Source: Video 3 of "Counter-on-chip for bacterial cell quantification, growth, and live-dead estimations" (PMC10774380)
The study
The authors 3D-print moulds by two-photon polymerization and use them to make small PDMS-on-glass chips for counting microbeads and bacteria under a microscope. They made three designs (G1, G2, G3). G3 has eight equal round chambers in a row, each of 50 µm radius and only 5 µm deep, joined by channels 20 µm wide. Each chamber is sized to fit one field of view at high magnification.

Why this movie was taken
It tests whether the same chamber used for counting can also be used to follow bacteria over time. It shows Escherichia coli (the study uses strain DH5αZ1) in a G3 chamber with LB medium. The study images at 37 °C on an inverted microscope. The image is greyscale and appears to be transmitted light; no fluorescent marker is mentioned for this movie. One chamber is shown, with channel openings at left and right. The printed clock runs from 00:00 to 11:00 hr over 23 frames, so about 30 min per frame. There is no scale bar; the chamber is about 100 µm across by design.

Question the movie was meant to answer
What happens to the number and arrangement of bacteria in the chamber over several hours in LB?

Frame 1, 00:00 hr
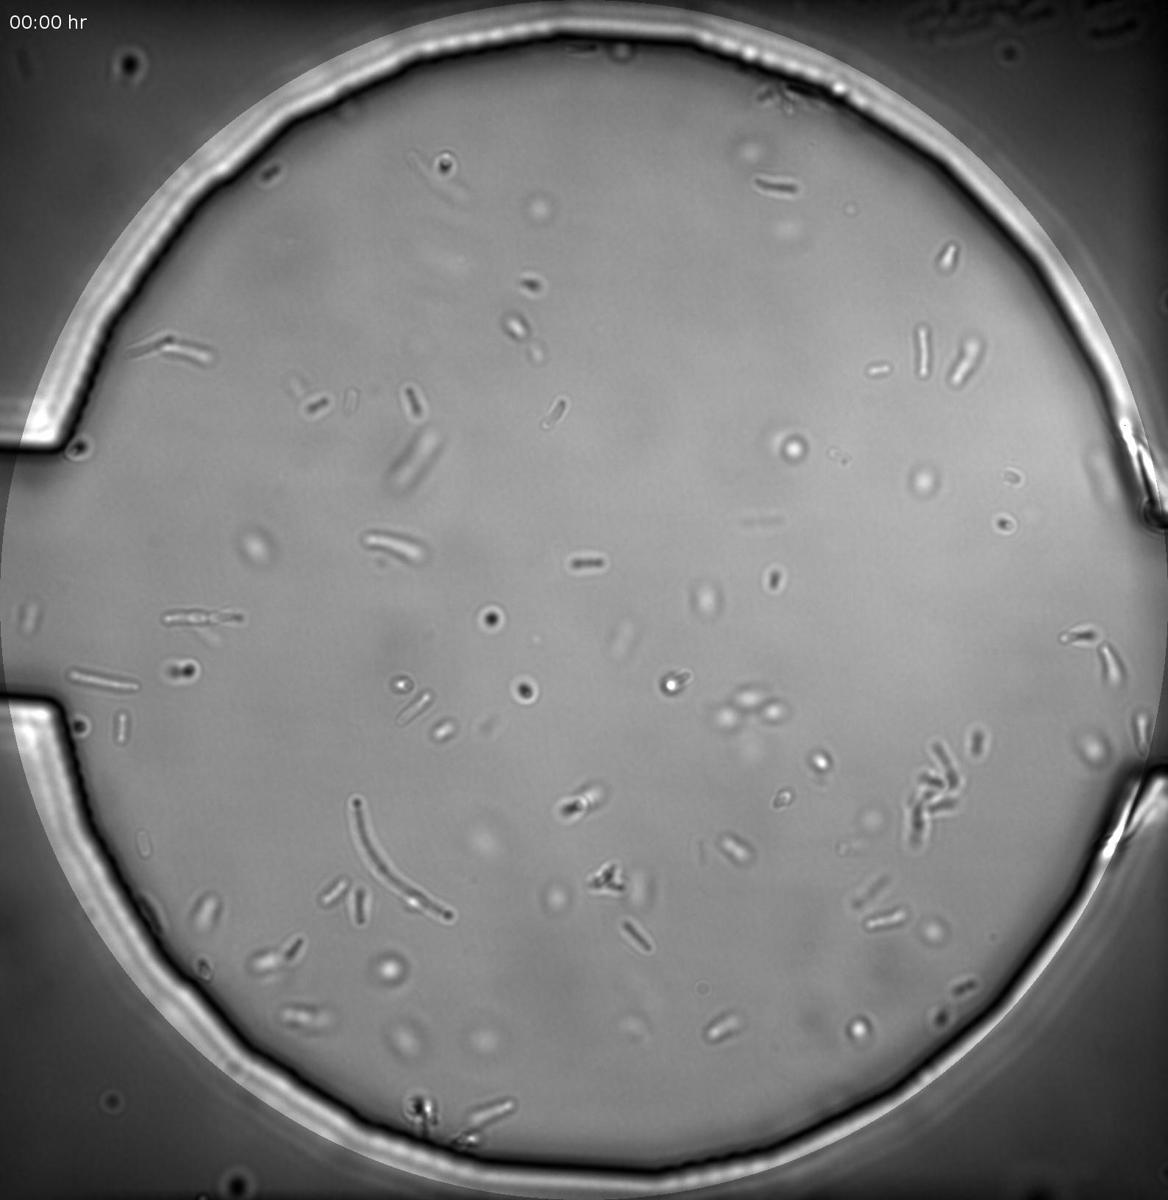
The chamber holds a sparse founding population of E. coli, mostly single cells with plenty of open medium between them. Each rod elongates by inserting new peptidoglycan along its side wall, copies its chromosome, then builds an FtsZ-directed septum at mid-cell; in LB at 37 °C, healthy E. coli typically repeats this every 20–30 min or somewhat longer, so the 30 min frame interval could skip whole generations. The movie asks whether these cells can grow when confined, and how their descendants share the space.

I estimate 80–95 bacteria or bacterium-sized objects. Many are rods about 3–5 µm long lying flat, while round or blurred ones are probably cells standing on end or at other depths, since 5 µm leaves room for several layers. A few end-to-end pairs may be dividing or newly separated. One curved filament, roughly 14 µm long, has apparently elongated without completing division. Small clumps sit near the right opening and lower centre, either sibling groups or aggregates.

At about 39 pL, the chamber already holds near 2 × 10⁹ cells per mL, dense for a liquid culture. Sustained growth would therefore probably depend on nutrients entering through the channels and oxygen crossing the PDMS. A single frame cannot show which cells are viable, attached or motile.

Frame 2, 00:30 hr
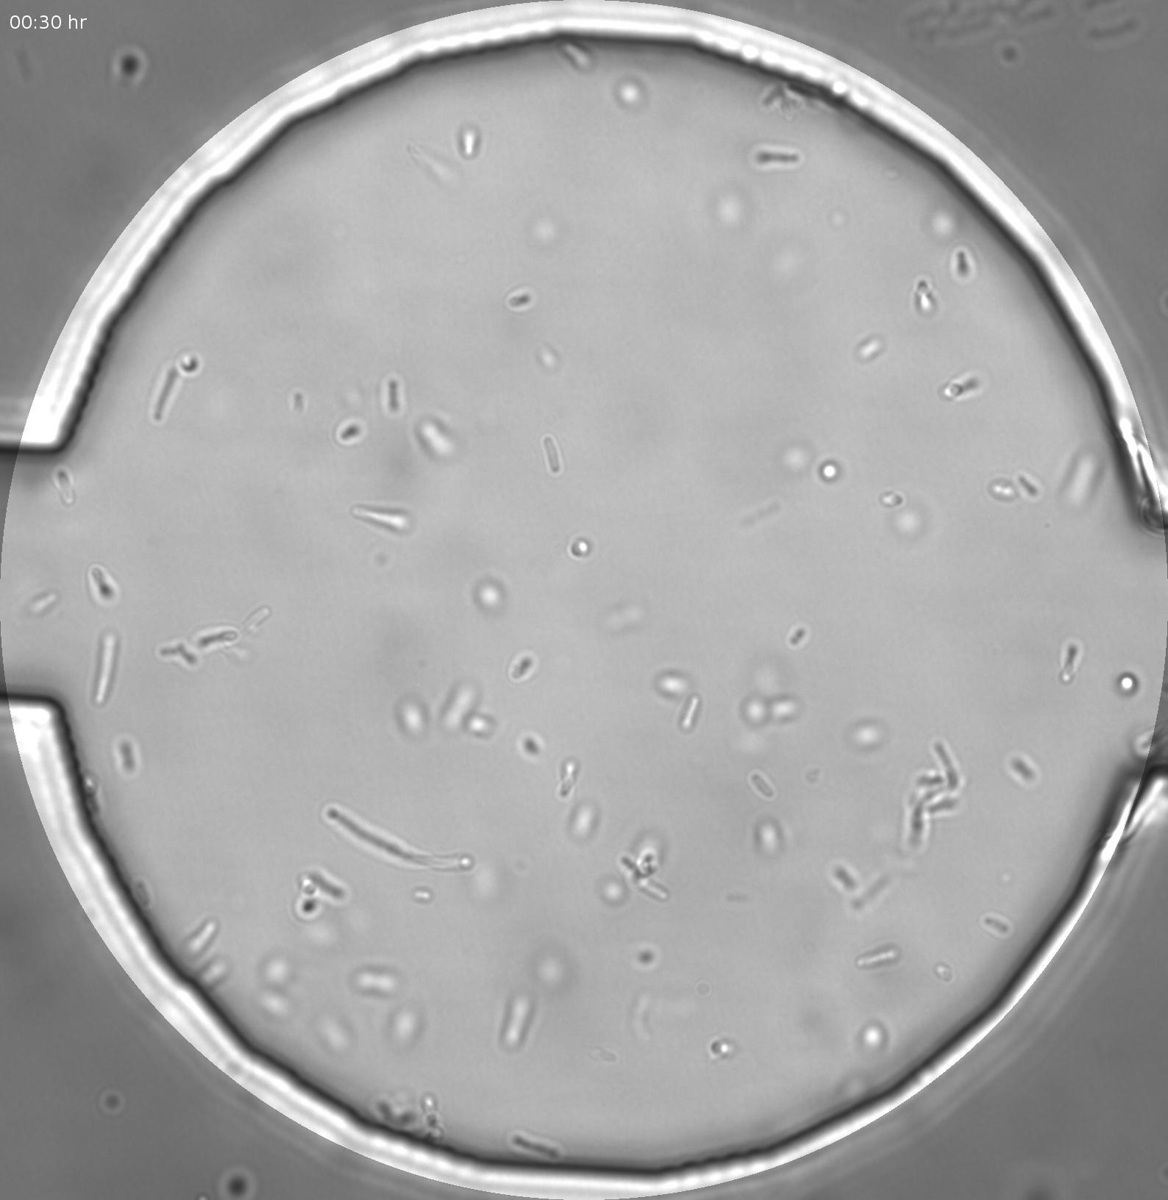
The population has not visibly multiplied: I count about 80–95 bacteria at both times, where a full doubling would give about 170–180. The founders may be in lag phase, rebuilding ribosomes and metabolic enzymes before committing to division. A few divisions offset by cells leaving through the channels could also keep the count level.

The cells mainly rearranged, and over strikingly short distances. About 70% of them lie within 3 µm of a place occupied before, against about 26% expected by chance, so most neighbours are probably the same cells slightly displaced. The long filament has swung round by about 30° and partly straightened while its middle moved only about 2 µm; it is still 13–14 µm long with no clear septum. The loose clump at lower centre has changed shape, while the cluster near the right opening keeps its position and shape, so it is probably stuck to a surface.

A freely diffusing rod could cross tens of micrometres in 30 min. Either something held most cells near their places, or these two images were taken much closer together than the clock says. In the second case, the steady count says little about lag.

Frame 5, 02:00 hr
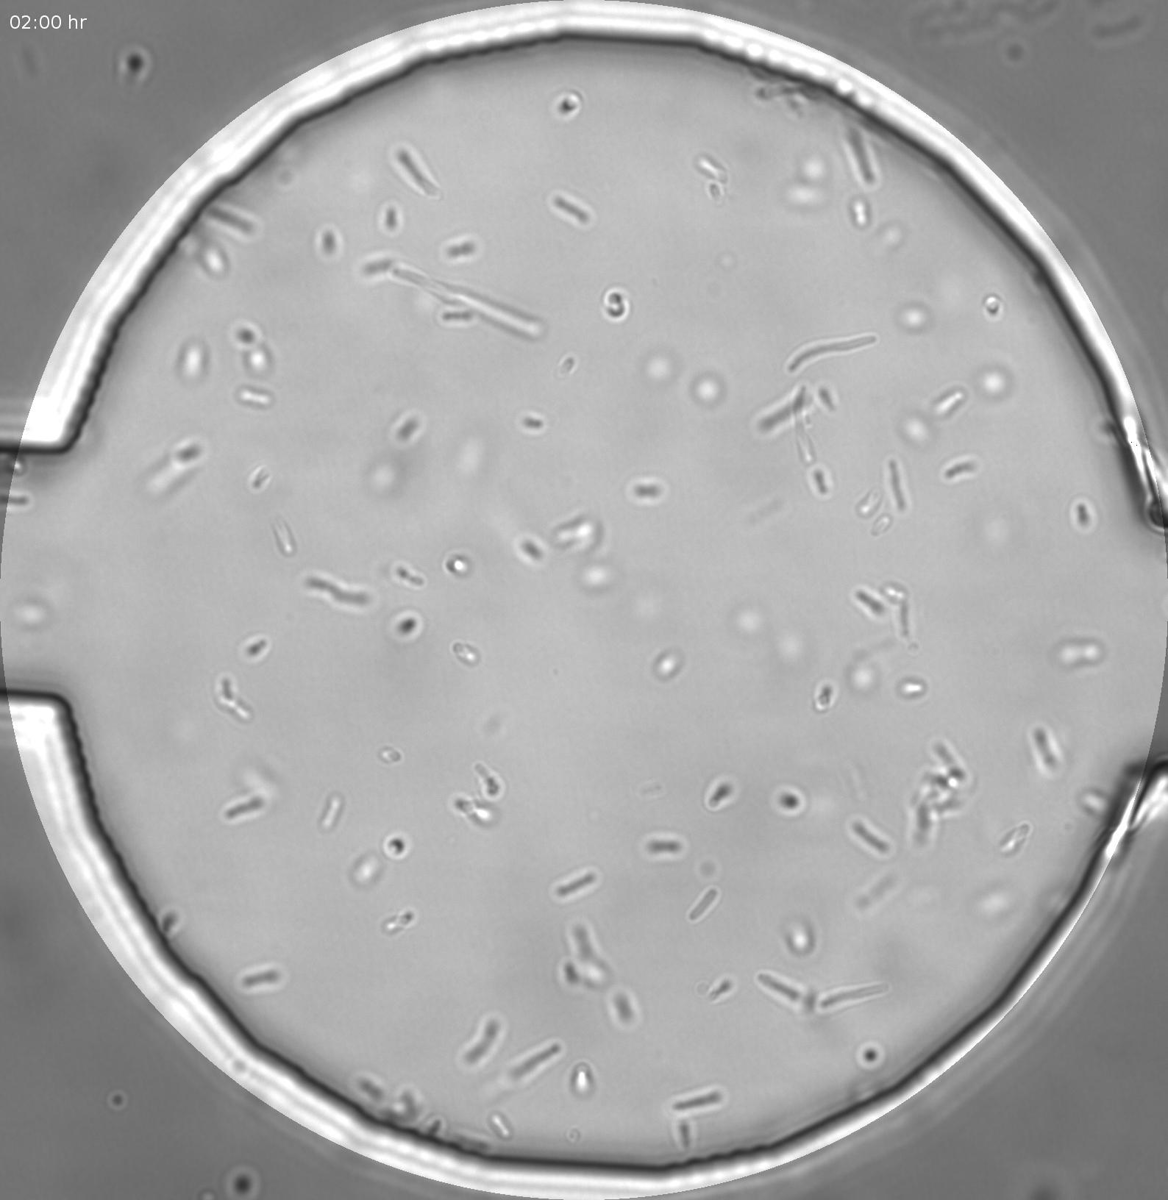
The population is probably beginning to divide, though slowly. I count about 110–120 bacteria now, against roughly 90 at 00:30, and the area they cover has risen by nearly half. Unchecked doubling in LB would give several-fold more in 90 min. Almost all of the rise comes after 01:00. Several rods look pinched at mid-cell, consistent with septation, and a few 5–8 µm cells may be elongating ahead of division. Cells entering through the channels, or settling into focus, could also contribute.

Surfaces do not restrain most cells: since 00:30 the free rods have taken positions in each frame that match the previous frame no better than chance, carried by diffusion, drift or swimming. A filament still about 14 µm long, probably the same one, now lies in the upper half of the chamber, apparently neither lengthened nor divided.

The cluster near the right opening and two faint rods keep their places, so these are probably surface-attached. One faint rod has pivoted about its place through tens of degrees, as a loosely tethered cell would, while the other keeps its orientation.

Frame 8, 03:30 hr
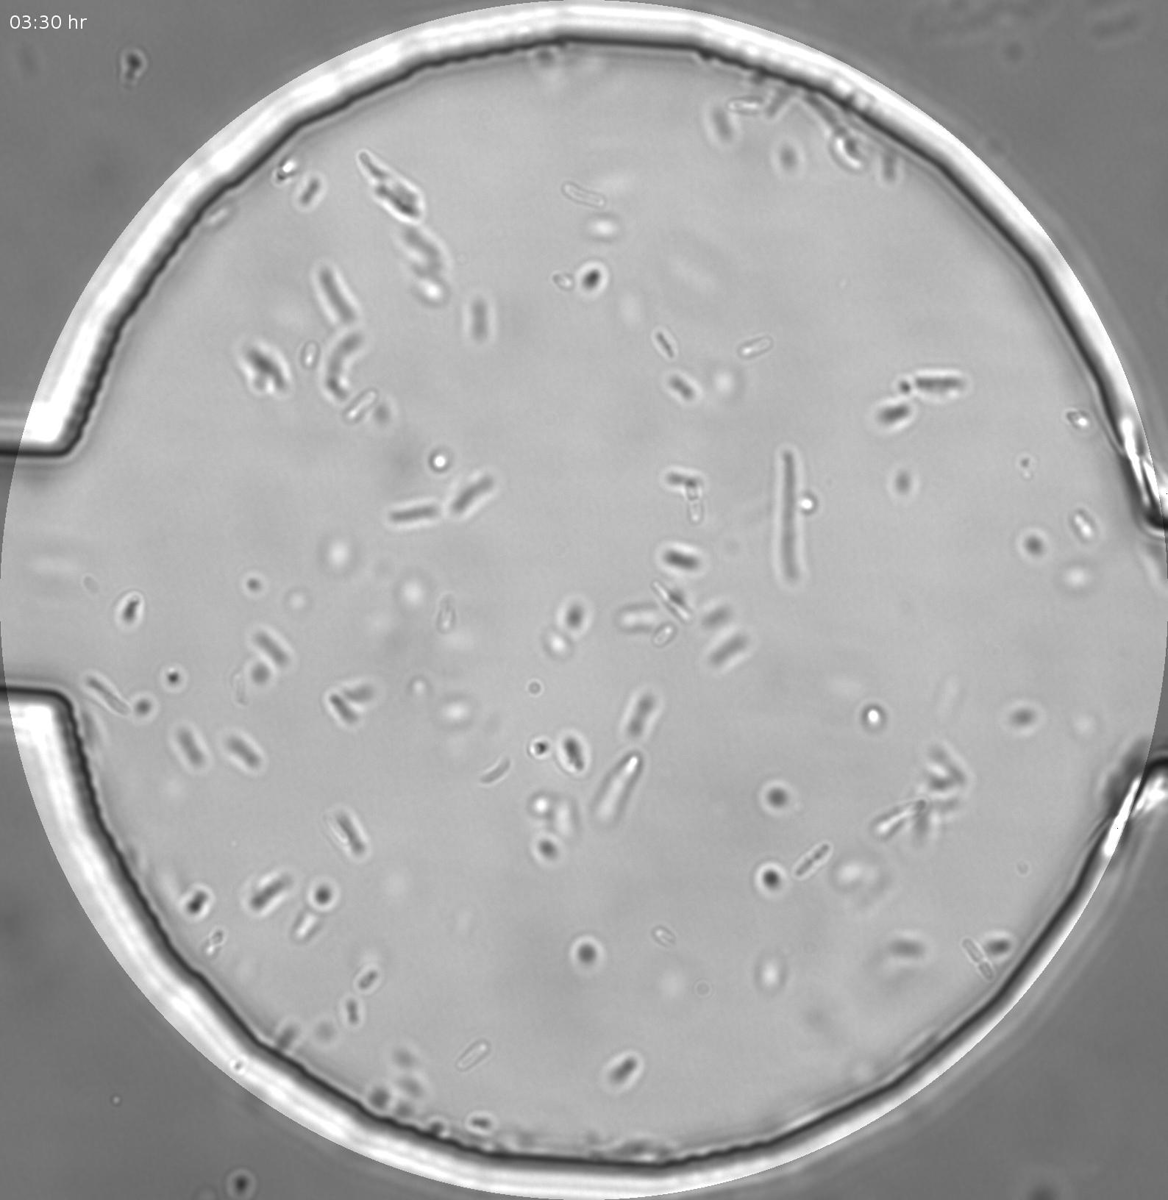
The population shows no clear net growth over these 90 minutes. I count about 105–115 bacteria, essentially the same as at 02:00. The number of separate objects dropped by about a fifth at 02:30 and had only partly recovered by 03:30, while the area covered by cells ended about a tenth higher. Changes of this size between half-hour frames probably reflect exchange, focus and grouping as much as division, so the rise at 02:00 does not yet prove that the culture has left lag phase.

Some cells do appear to be dividing: at 02:30 one rod showed two constrictions, and at 03:30 several rods lie end to end or in small bundles of three or four. Either divisions are rare, perhaps limited by nutrients or oxygen at this density, or daughters are lost through the channels about as fast as they form.

Exchange is plausible, because free rods take up new positions every half hour and a long curved filament lay at the left opening at 02:30 while another was inside. A straight filament about 12 µm long now lies right of centre, so I can't claim it is the one I was following, nor infer its growth. The cluster near the right opening keeps its place while rods around its edge change, consistent with an anchored core that passing cells touch or briefly join.

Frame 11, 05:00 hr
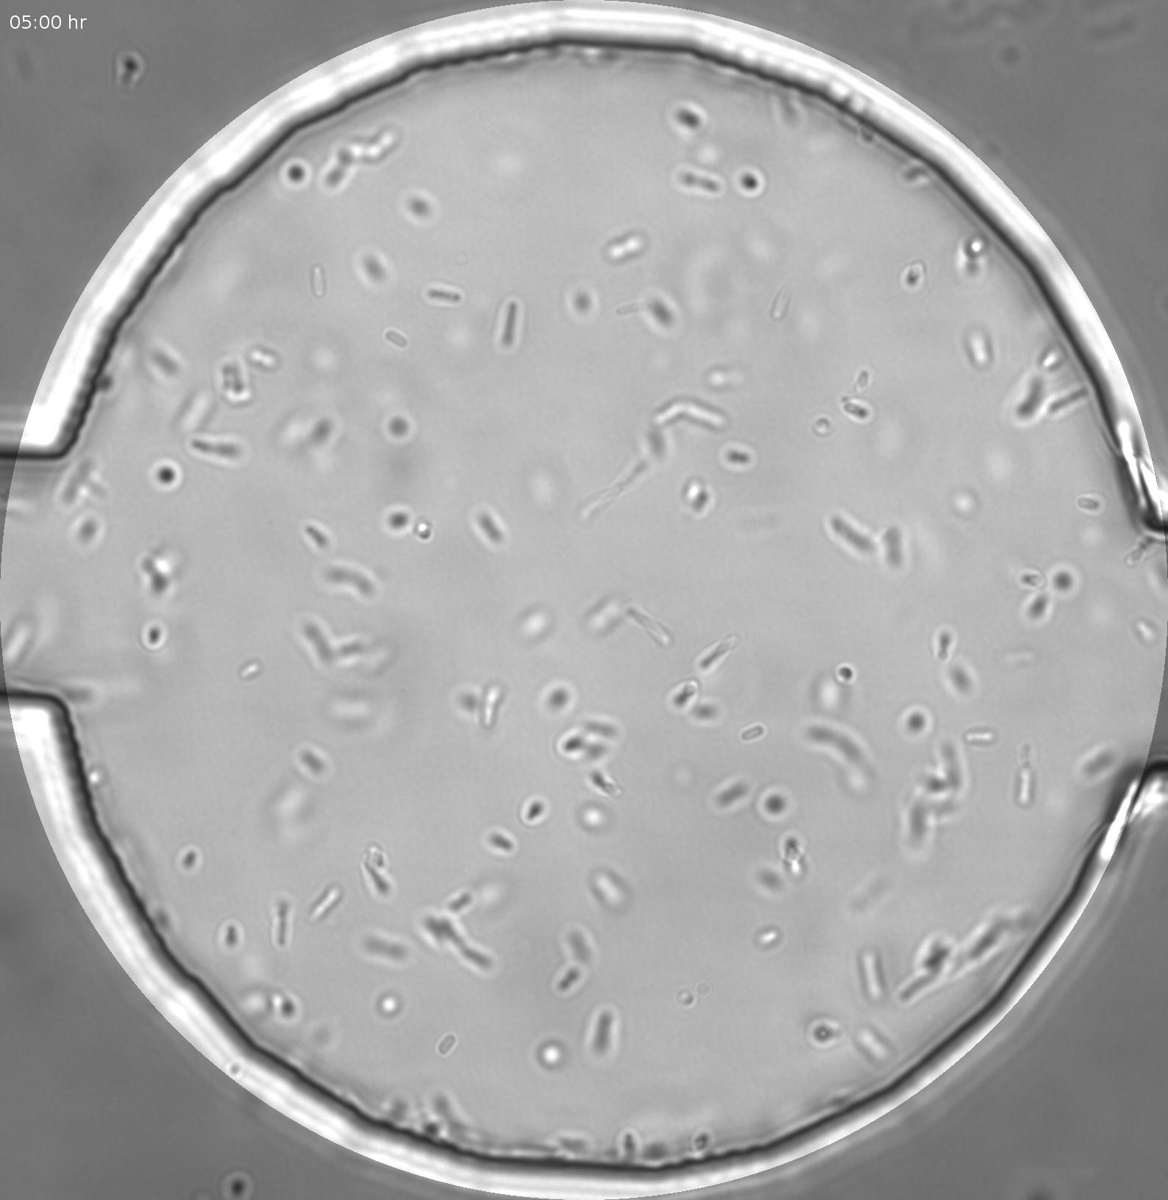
The population is probably growing slowly, with some divisions outpacing losses. I count about 125–140 bacteria now, against 105–115 at 03:30. That rise of roughly a fifth is only slightly beyond my counting error, and it is far below the several doublings expected in 90 min of unrestricted growth in LB. Several rods are pinched or lie end to end, some bent into V shapes, as sisters often do after septation, although chance contact looks similar.

Cells have begun to form compact clumps. At 04:30 two tight groups about 5–8 µm long, each probably of six or more overlapping rods, lay near the upper-left wall and at lower centre. Neither is recognisable at 05:00, so they broke up, dispersed or left the chamber; looser groups likewise form and vanish between frames.

A straight filament about 12 µm long was in the upper left at 04:00, but none is visible now. A kinked, segmented chain about 17 µm long lies above the centre, either a filament that has finally started to divide or separate cells touching.

The cluster near the right opening has kept the same few rods, at about the same lengths, since the start. Those attached cells have neither elongated nor divided in 5 h, so they are probably dormant or dead, unlike the dividing free cells.

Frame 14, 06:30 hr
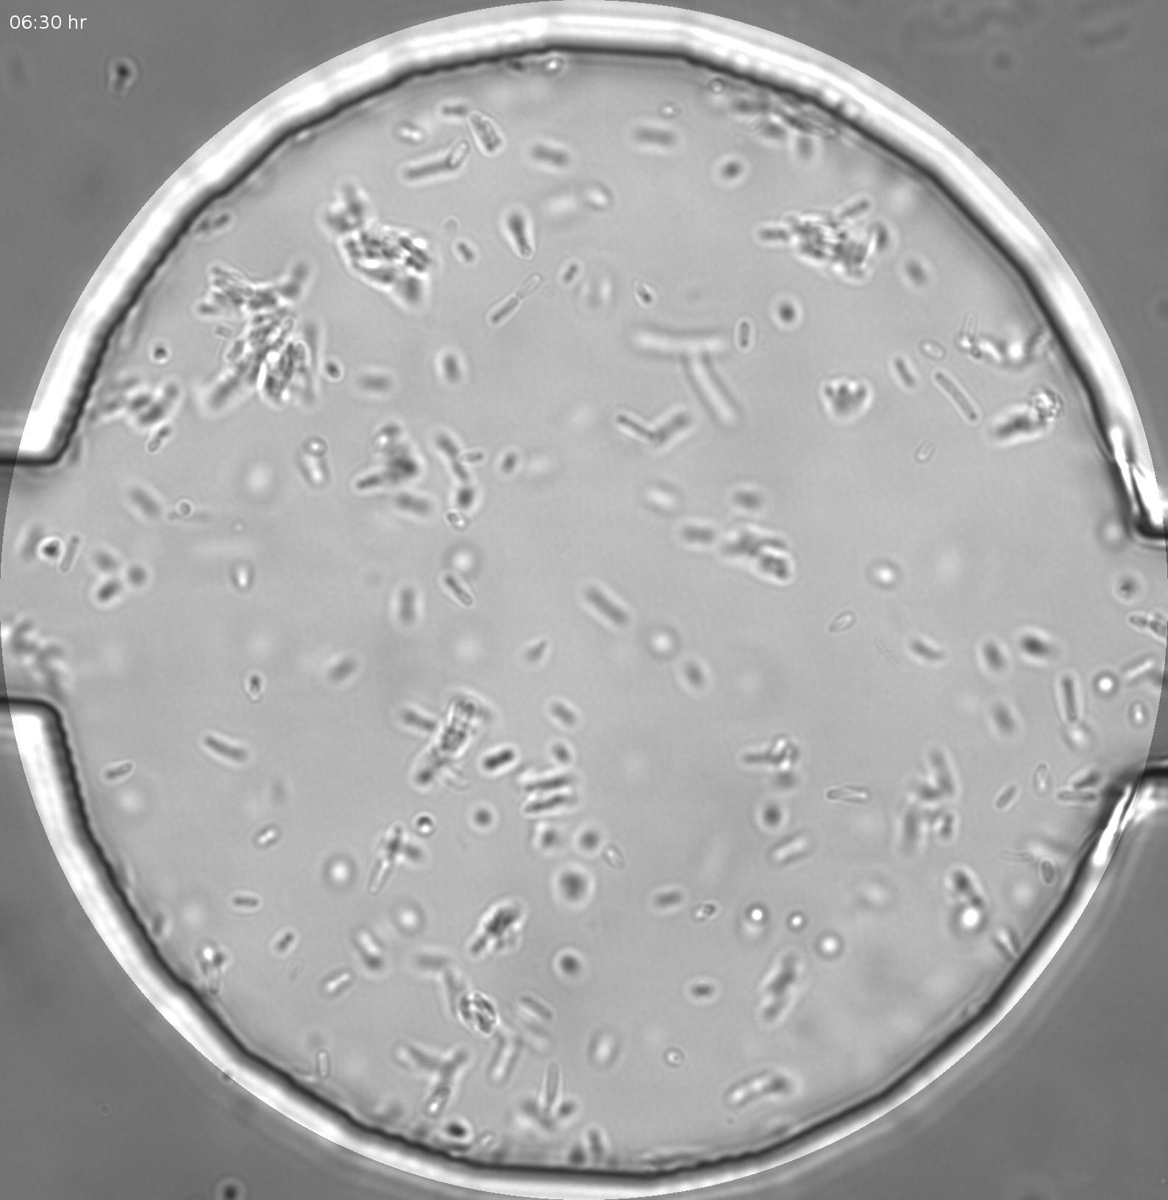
The bacteria are now forming larger and more persistent clumps, as well as increasing in number. Multicellular clumps were present again by 05:30, and by 06:30 three aggregates about 10 µm across, each of perhaps 15–30 overlapping rods, lie in the upper half of the chamber, with smaller bundles elsewhere. I estimate 180–220 bacteria against 125–140 at 05:00, and the area they cover has risen by about half, though overlap makes this rough. Pinched rods and end-to-end pairs suggest division contributes.

One founder would need four or more doublings in 90 min to make such a clump, while the population rose by less than one. So the clumps probably gathered existing cells, kept some daughters, or drifted in through the channels. Some rods lie side by side, which maximises contact. In another E. coli K-12 strain at 37 °C, such clumping depends on the surface adhesin antigen 43 and on motility, and strengthens with cell density [PMC5056481]; whether either acts here is only a guess.

Clumps occupy the upper left in every frame from 05:30 to 06:30, unlike the pair that disappeared after 04:30, but their shapes and positions change, so most seem free-floating. The cluster near the right opening stays anchored.

